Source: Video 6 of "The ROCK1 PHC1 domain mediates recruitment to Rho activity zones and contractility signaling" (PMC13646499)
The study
The authors use TIRF microscopy of living, adherent human U2OS cells to ask how the kinase ROCK1, an effector of the small GTPase Rho, is coupled to Rho activity at the cell cortex, and which parts of ROCK1 matter for this.

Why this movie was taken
It compares full-length ROCK1 with a full-length version carrying four point mutations (L1199A/F1174A/E1203K/A1292R, "mutCPH") in its C-terminal PHC1 domain, chosen from a structure prediction. Two cells are shown, each as a pair of greyscale panels. A: mCitrine-GEF-H1 C53R (left) and mCherry-ROCK1 (right). B: mCitrine-GEF-H1 C53R (left) and mCherry-ROCK1 mutCPH (right). GEF-H1 C53R is a constitutively active Rho activator, expressed to stimulate the contraction signalling network and used as a readout of Rho activity. TIRF detects fluorescence close to the attached plasma membrane, so local brightness reports protein there. Imaging started 42 h after plating on collagen-coated glass; 7.5 frames per min (8 s apart), clock 00:00 to 29:44 min:sec. Scale bars 10 µm.

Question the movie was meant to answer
How do the ROCK1 and GEF-H1 signals at the membrane behave in space and time, and does this differ between normal and mutant ROCK1?

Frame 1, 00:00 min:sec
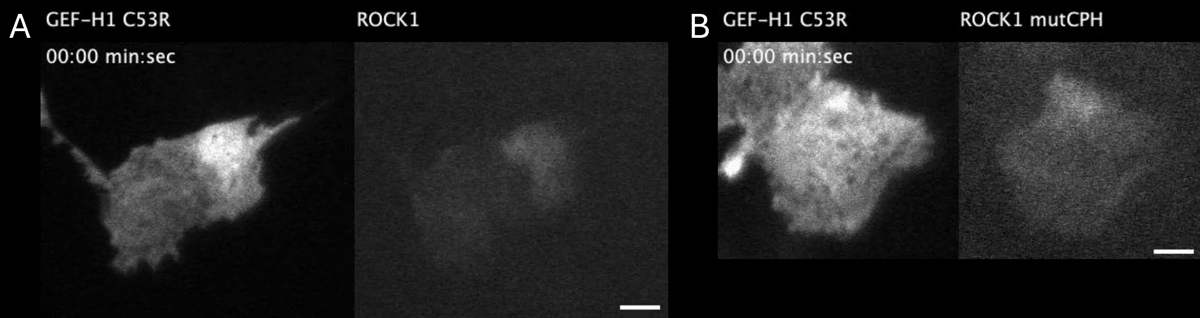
These cells carry the Rho contraction network at their adherent cortex. GEF-H1 loads Rho with GTP, and active Rho engages effectors such as ROCK, which promotes myosin II activity by phosphorylating myosin light chain and inhibiting its phosphatase. In earlier work on adherent cells, active Rho also drew GEF-H1 to the membrane, amplifying itself, while slower myosin-linked inhibition shut Rho off, giving pulses and travelling waves. The C53R mutation frees GEF-H1 from microtubule-bound inhibition, so its membrane signal can serve as a Rho readout. The test is whether ROCK1 follows that signal, and whether it still does with four changes in PHC1, a domain that probably contributes to Rho or membrane binding.

In the first cell, GEF-H1 is concentrated in one end, beside a thin process, and ROCK1 is enriched in a curved patch in the same region, as expected if active Rho recruits it there. The mutant-expressing cell has GEF-H1 across most of its base, whereas ROCK1 mutCPH is faint and diffuse except for a modest enrichment in one lobe. That could be residual recruitment, or simply more cytoplasm or closer membrane within the TIRF field. One frame cannot separate these; signals that rise and fall together would favour recruitment.

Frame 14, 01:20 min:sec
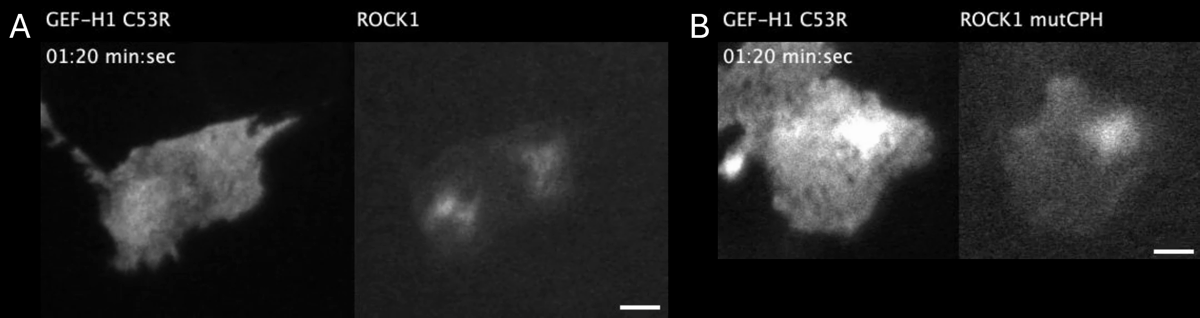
Rho activity at the cortex is pulsing, and both forms of ROCK1 respond. In the first cell, GEF-H1 leaves the end beside the thin process within about a minute, while a weaker pulse builds at the opposite end. ROCK1 keeps accumulating at the first end as GEF-H1 begins to fade, is strongest around 00:48, and is still present at 01:20 when GEF-H1 enrichment is almost gone. This delay suggests that ROCK1 is retained after the activator departs, or that active Rho outlasts it. At the new site ROCK1 gathers into compact, streaky patches narrower than the GEF-H1 zone, so something besides Rho, perhaps actomyosin, may help hold it.

ROCK1 mutCPH shifts from the lobe into the neighbouring cortex, where GEF-H1 also surges by 01:20. With the cell outline almost unchanged, this favours residual recruitment over mere cytoplasmic volume. The mutant patch looks more diffuse, but its weak signal makes that comparison uncertain.

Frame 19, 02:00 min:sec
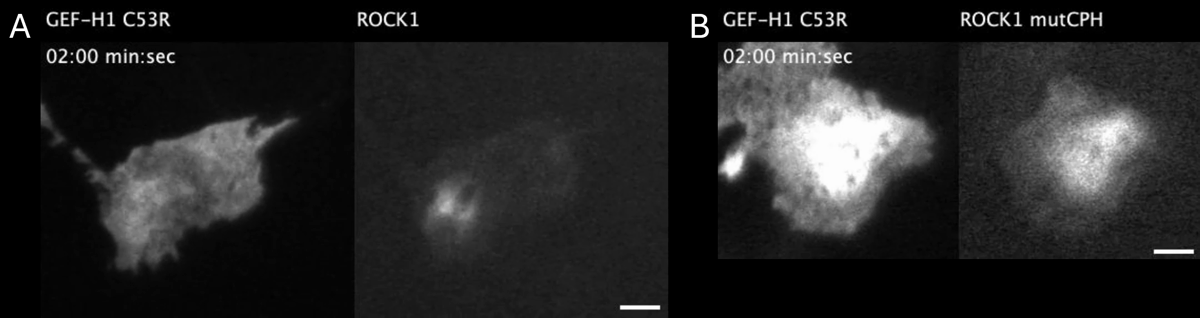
In the mutant-expressing cell, Rho activation is spreading as a wave. The GEF-H1 zone extends from its starting region into the central base of the cell, and ROCK1 mutCPH advances with it, its leading edge moving roughly 10 µm in 40 s while the original site stays enriched. That is probably too fast for cortical flow and the cell edge barely moves, so new molecules are most likely binding as self-amplifying Rho activity recruits its neighbours. The match in position and timing strengthens the case that mutCPH keeps some Rho-dependent recruitment. Its zone is broad and smooth, filling much of the GEF-H1 region.

In the first cell, ROCK1 leaves the end beside the thin process, mostly by about 01:36, so its retention after GEF-H1 lasted only tens of seconds. At the opposite end it is still accumulating in compact patches at 02:00, although the much broader GEF-H1 zone peaked near 01:28 and has begun to fade, so ROCK1 lags its activator on the way up as well. This contrast hints that PHC1 helps concentrate ROCK1 locally, but GEF-H1 patterns and probably expression levels differ between the cells.

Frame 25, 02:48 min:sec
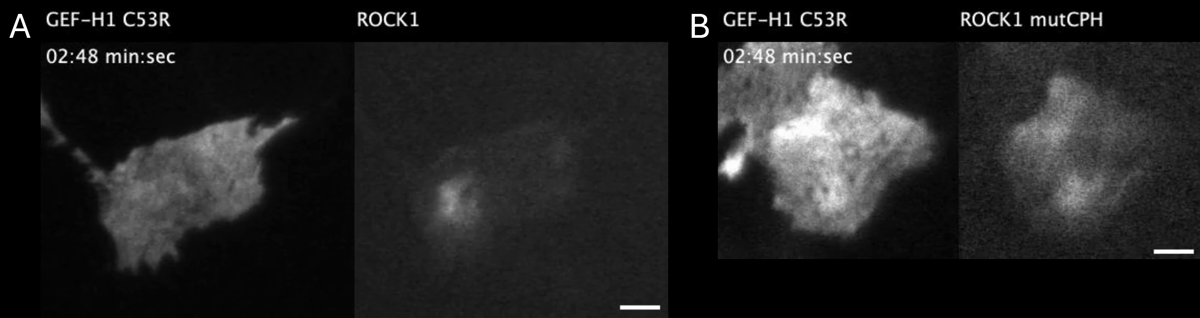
In the mutant-expressing cell, the Rho wave is moving outward and its wake is switching off. ROCK1 mutCPH thins in the cell centre from about 02:16, then leaves the starting region quickly after 02:32, while enrichment persists or grows toward the opposite margin and in two neighbouring lobes. By 02:48 GEF-H1 has also dropped centrally, and its remaining peaks broadly match those of mutCPH. Advance at the front with loss behind fits delayed inhibition, perhaps through myosin, and shows that mutCPH releases as well as binds. Near-saturated GEF-H1 display hides which protein leaves the centre first.

In the first cell, the opposite end is switching off: GEF-H1 enrichment there falls to half by about 02:22 and is almost gone by 02:48. ROCK1 nevertheless remains, its forked patches drawing into one dimmer, compact focus. This second delayed exit supports retention beyond GEF-H1 enrichment; the merging could reflect local actomyosin contraction, though actin and myosin are not imaged.

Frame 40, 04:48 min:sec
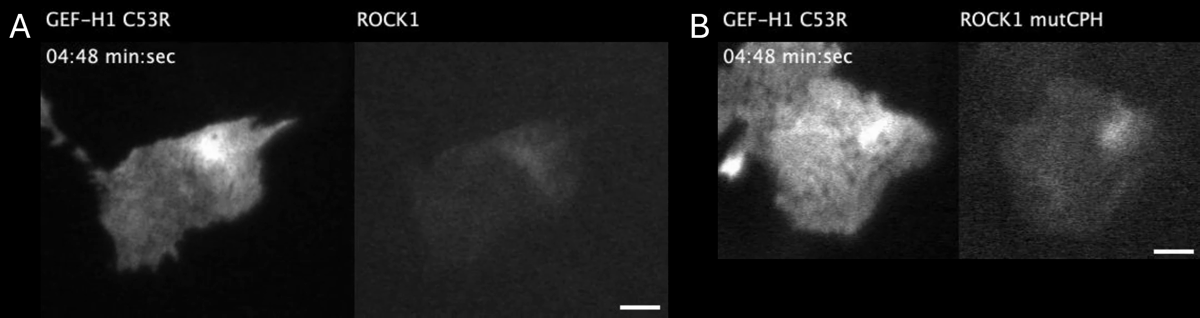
Both cells pass through a quiet, low-Rho phase and then fire again, as expected of an excitable network recovering from inhibition. Wild-type ROCK1 leaves its last focus between 03:04 and 03:28. Over the same period mutCPH retreats to a marginal lobe and a shrinking spot, then disappears, completing the wave's outward exit. Neither ROCK1 shows a clear patch for most of the next minute.

In the first cell, GEF-H1 then rises again at the end beside the thin process, starting weakly by 04:24, about three and a half minutes after it faded there. ROCK1 is still dim there at 04:48, but it forms a curved band running beyond the GEF-H1 peak, much like its opening patch. A lasting local structure, possibly actomyosin, may guide it, and its modest level fits the earlier lag.

In the mutant-expressing cell, matching GEF-H1 and mutCPH peaks reappear near the pointed corner, within about 1 µm of where the first wave grew at 01:12. This cortex is therefore a repeat ignition site, perhaps the first to recover or the best supplied with activator. The compact patch shows that mutCPH does not always spread broadly: its extent may largely follow the local Rho zone.

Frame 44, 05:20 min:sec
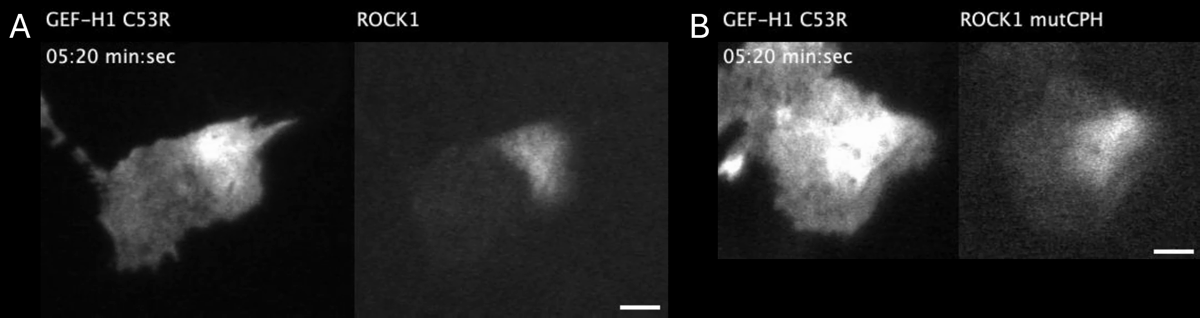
Both second-round activations are now growing, one largely in place and the other as a wave. In the first cell, GEF-H1 changes little after about 04:56, yet ROCK1 keeps loading along its curved band right through 05:20, gaining about half again in that time. This repeats the earlier lag and suggests that ROCK1 accumulates through slow binding or retention while Rho stays active, although GEF-H1 is close to display saturation at its peak. ROCK1 brightens within much the same outline, again consistent with a local scaffold.

In the mutant-expressing cell, Rho activation spreads from its corner toward the cell centre and along the adjacent margin, the front covering roughly 8–10 µm in 32 s, and mutCPH extends with it. Small GEF-H1-poor spots stay put as the zone passes around them, strengthening the case for new recruitment over cortical flow. The compact patch at 04:48 was therefore a young wave; mutCPH still follows the local Rho zone as it expands.

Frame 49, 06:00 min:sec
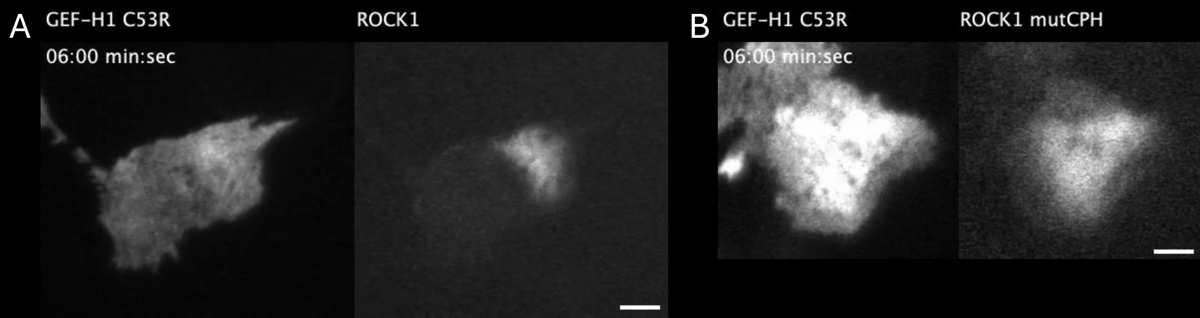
In the first cell, Rho activation at the end beside the thin process is switching off, yet ROCK1 stays. GEF-H1 fades progressively from about 05:28 and keeps only about a quarter of its enrichment by 06:00, while ROCK1 remains strong, its patch slightly smaller and streakier. This third instance makes delayed exit a consistent feature here. ROCK1 is probably retained by lingering active Rho or by another cortical contact. Inhibition downstream of ROCK may help end activation, but myosin is not imaged.

In the mutant-expressing cell, the wave crosses the base. The mutCPH maximum first moves from the corner into the centre, then the zone reaches toward the opposite margins, covering roughly 8 µm in 40 s. The corner stays enriched in mutCPH as its GEF-H1 begins to dim, though GEF-H1 display is clipped there and a small lag cannot be read. Small gaps appear centrally in both signals, perhaps the first cortex to switch off, or membrane lying farther from the glass. mutCPH still lacks the compact, streaky pattern of the normal ROCK1 patch.

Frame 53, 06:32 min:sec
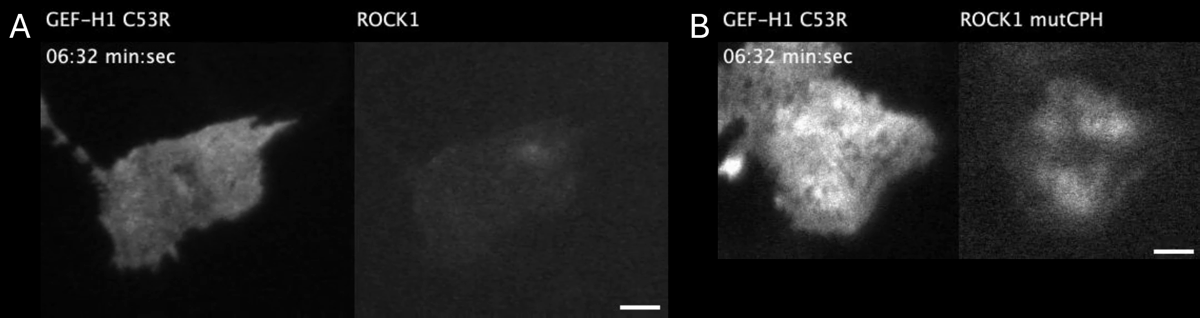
ROCK1 completes its delayed exit in the first cell. It stays strong until 06:08, then leaves most of its band within about 16 s, reaching half its level about 22 s after GEF-H1 did. The lower arm of the band fades first, leaving one dim focus a few micrometres inside the margin by 06:24. That focus sits within about 2 µm of the last GEF-H1 peak at 06:00, so where ROCK1 lingers may simply show where Rho switched off last. The hold and rapid loss suggest that ROCK1 detaches once lingering active Rho, or another contact, falls below what is needed to keep it. The arm seems to dim mostly in place, so release explains the change better than flow.

In the mutant-expressing cell, the wave is again breaking up from the centre, where small gaps widen and join into a band. mutCPH remains near the original corner, at the opposite side and in the lower lobe. GEF-H1 also dims and broadly splits. Around the ignition site the two proteins fall to half within about one frame of each other, so mutCPH shows much less hold than ROCK1 does in the first cell.

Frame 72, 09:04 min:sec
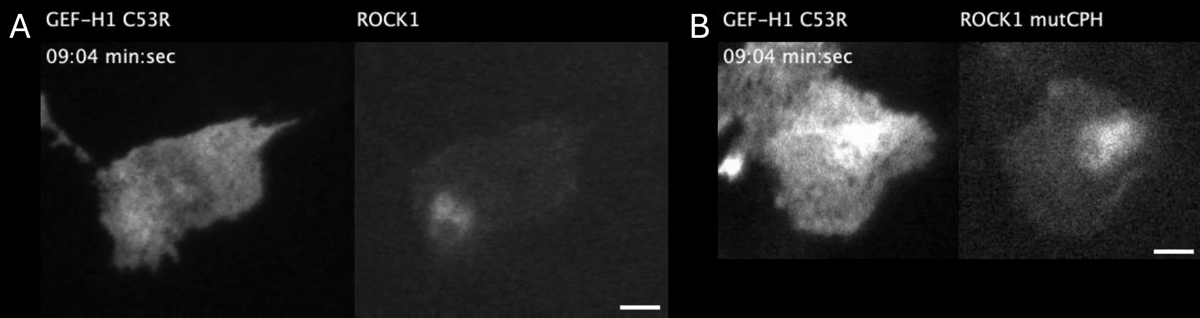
Both networks pass through another quiet phase and fire a third round. In the first cell, ROCK1's residual focus has gone by 06:56. Activation then returns to the opposite end, quiet since about 03:00. GEF-H1 is clearly enriched there by 08:16 while ROCK1 is still modest, and ROCK1 keeps loading through 08:40 as GEF-H1 changes less, repeating its slow accumulation. ROCK1 again forms a compact, forked patch inside a broader GEF-H1 zone, much as it did in that end's first round, which strengthens the case for a lasting local scaffold. The two ends have now alternated twice, perhaps because each recovers while the other is active.

In the mutant-expressing cell, mutCPH largely leaves its three peaks by 06:56, with weak spots lingering at the upper margin. By 08:40 matching GEF-H1 and mutCPH peaks appear beside the pointed corner, where one remnant sat at 06:32, so this cortex can refire within about two minutes. The mutCPH zone then widens from about 10 to 16 µm in 24 s, smooth rather than forked, so recruitment clearly survives.

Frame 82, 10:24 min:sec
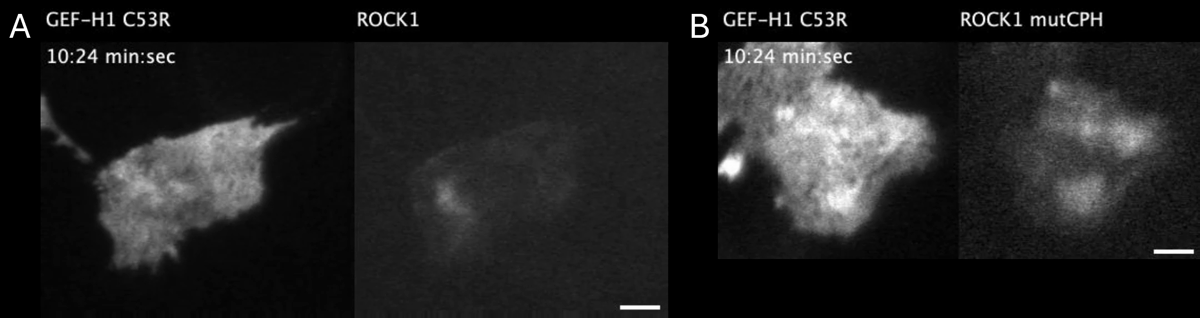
The mutant-expressing cell runs its third Rho wave through the same life cycle as the first two. The mutCPH front sweeps from beside the pointed corner into the centre, covering roughly 8 µm by 09:44. The centre then opens into gaps at 10:00 and a clear band by 10:08. Surviving mutCPH stays toward the corner and upper margin, while a second patch moves into the lower lobe, where GEF-H1 also peaks by 10:24. In all three waves the igniting cortex keeps mutCPH for about 80–95 s between half-rise and half-fall. That regularity supports delayed local inhibition with recruitment continuing at the edges, though near-saturated GEF-H1 display hides its exact timing.

In the first cell, ROCK1 is again outlasting GEF-H1. GEF-H1 enrichment fades gradually and is mostly gone by 10:24, while ROCK1's forked patch condenses into one dimming focus, as it did in this end's first round. Such repeatability favours a local cortical scaffold, possibly contracting. GEF-H1 also brightens everywhere by about a quarter in the single frame at 10:24, including the neighbouring process and empty background, while ROCK1 does not; this is an imaging change, not Rho activation.

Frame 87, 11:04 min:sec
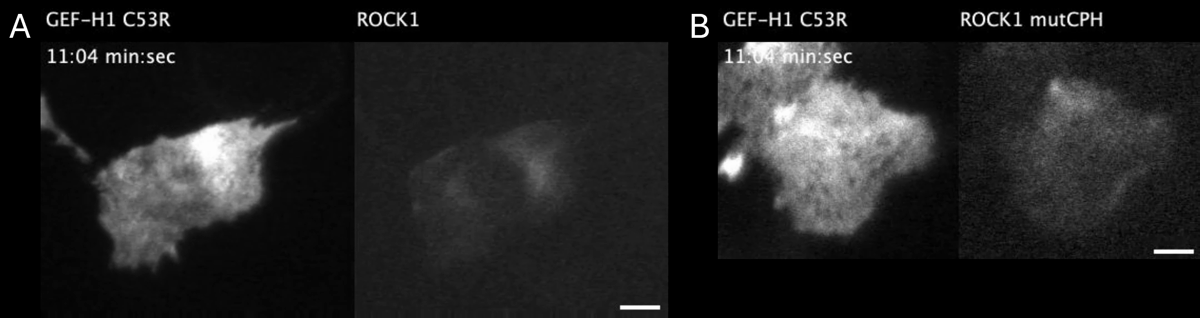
In the first cell, the process-bearing end starts its third round, continuing the alternation between the ends. GEF-H1 first gathers in a small spot at the cell margin by about 10:40, then intensifies and spreads roughly 7 µm inward by 11:04, probably by self-amplifying Rho activation, since the cell outline barely moves. ROCK1 becomes faintly visible at 10:48 and clear by 10:56, again rebuilding a curved band, now strongest about 5 µm deeper in the cell than the GEF-H1 peak. Local GEF-H1 level therefore does not alone set where ROCK1 collects, although GEF-H1 is near display saturation. Meanwhile, ROCK1 at the opposite end fades almost away, so the two activities briefly overlap.

The mutant-expressing cell finishes its outward switch-off. mutCPH patches in the lower lobe and pointed corner shrink in place and are largely gone by 11:04; the lobe's remnant outlasts its GEF-H1 peak by perhaps 10 s. An enriched spot remains at the upper margin, as after the second wave. mutCPH thus releases promptly once activation ends, with less obvious retention than ROCK1.

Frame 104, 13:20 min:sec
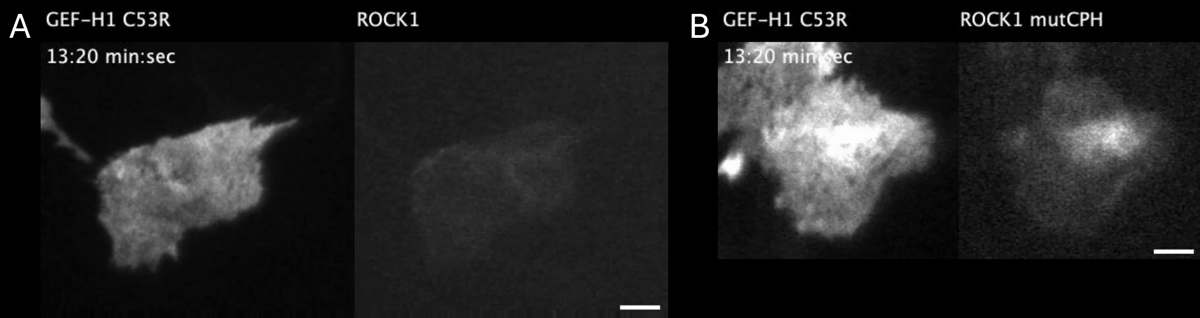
The first cell completes its third round at the process-bearing end. GEF-H1 enrichment is already receding by 11:52, while ROCK1 stays strong and streaky through 12:08, then shrinks by 12:32 to one focus that is nearly gone by 12:56. This repeats the earlier hold and rapid release, with ROCK1 about 20 s behind GEF-H1 at half-fall. The last focus lies within about 3 µm of the one left at 06:24, and again over the last GEF-H1 peak, so a site that switches off last explains it as well as a local scaffold. A small GEF-H1 arc near the cell middle gathers no matching ROCK1; it may be folded or closer membrane rather than a Rho pulse.

In the mutant-expressing cell, a fourth wave starts near the pointed corner. mutCPH appears faintly at 12:32, forms a compact focus by 12:56 and spreads toward the centre by 13:20 within a wider GEF-H1 zone. Onsets since the second wave are roughly four minutes apart, as expected if recovery from inhibition sets the pace. The upper-margin mutCPH patch lasts until about 12:00, but GEF-H1 stays raised there until then as well, so it too leaves with its activator.

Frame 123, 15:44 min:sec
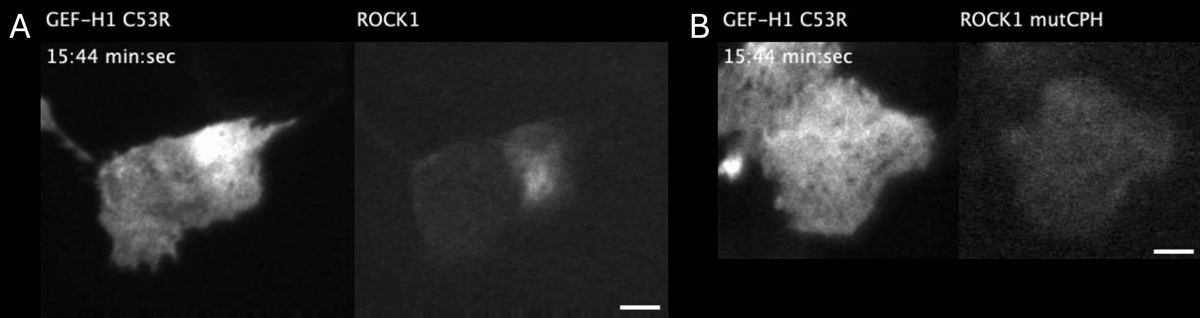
The first cell breaks its end-to-end alternation: after a quiet spell lasting to about 14:32, the process-bearing end fires again without a clear ROCK1 patch at the opposite end. Alternation is therefore a tendency, not a fixed rule. ROCK1 reappears from about 14:40 as a compact focus deep in that end, roughly 8 µm from where the last round finished. GEF-H1 begins a slight rise at the same spot by 14:32 and climbs with it, well before GEF-H1 becomes intense near the process base at 15:44. The order of events at one site is thus still activator first, then ROCK1; ROCK1's low background simply makes a modest Rho rise easy to see.

In the mutant-expressing cell, the fourth wave advances roughly 12 µm into the lower lobe by 14:08, then splits by 14:32. The igniting cortex holds mutCPH for about 105 s, slightly longer than in earlier waves, so the delay varies. The mutCPH lobe patch shrinks and is faintly visible at 15:20, while a weaker upper-margin patch also lingers; both are essentially gone by 15:44. At the lobe mutCPH falls to half within a frame of GEF-H1, so no clear retention shows here.

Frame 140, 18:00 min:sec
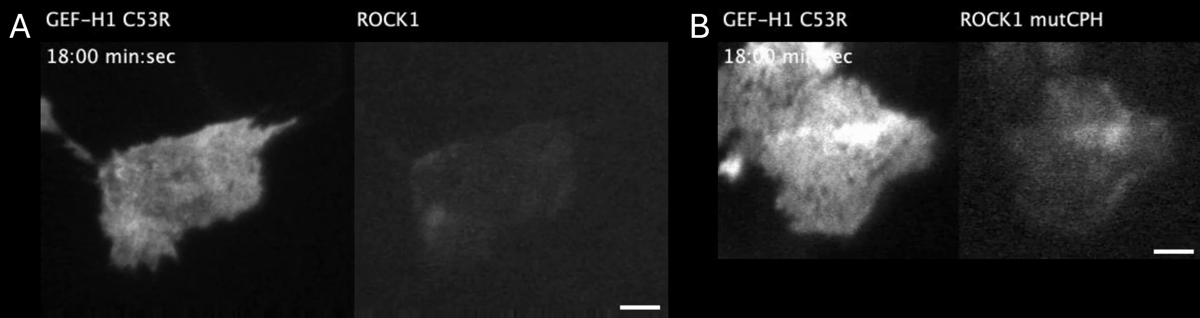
In the first cell, the process-bearing end switches off and the opposite end wakes after about seven quiet minutes. GEF-H1 contracts from a broad zone at 16:08 to a fading spot by 16:48, while ROCK1 stays strong. ROCK1's lower arm dims first, leaving its maximum over the last GEF-H1 peak. It then drops sharply by 17:12 to weak spots near the margin, gone by 17:36. This hold and release matches earlier rounds: ROCK1 again reaches half about 22 s after GEF-H1, and the main remnant sits where the last focus did at 12:48, with a second weak spot beside it. By 18:00 the opposite end shows small GEF-H1 and ROCK1 rises, GEF-H1 somewhat ahead.

In the mutant-expressing cell, a fifth wave starts near the pointed corner. mutCPH is faint there at 17:36, and by 18:00 it forms a band reaching inward that matches the GEF-H1 peak. Onset is about five minutes after the fourth, so recovery time varies. A thin mutCPH stripe along the margin, which stays put through quiet phases and waves alike, may be a membrane fold or a Rho-independent contact.

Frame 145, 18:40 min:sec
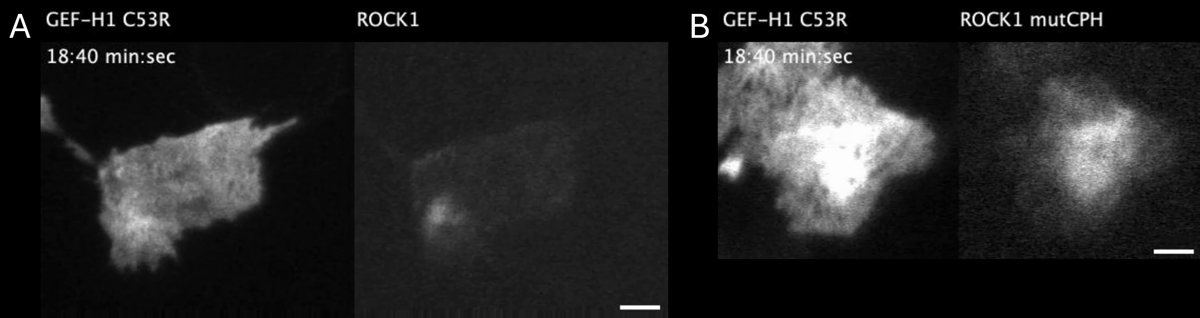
Both cells are amplifying Rho activity, one in a fixed zone and the other as a travelling wave. In the first cell, GEF-H1 strengthens gradually at the end opposite the thin process, and ROCK1 loads over the same 40 s. ROCK1 again gathers into a compact, slightly forked patch inside the broader GEF-H1 zone, as in that end's two earlier rounds. The return of this shape after about seven quiet minutes supports a persistent local scaffold, or a site that is re-formed each time.

In the mutant-expressing cell, mutCPH spreads roughly 12–13 µm from its band into the lower lobe, matching the GEF-H1 expansion, so the front runs at about 0.3 µm per second. At 18:08 a faint mutCPH patch appears ahead of the band and then merges with it, so new cortex is probably igniting rather than flowing. The band stays enriched, while a slight central dip by 18:32 may mark early switch-off. The marginal mutCPH stripe stays in place under the glow of the passing wave and neither grows nor moves with it, as expected of a fold or lasting contact rather than a Rho pulse.

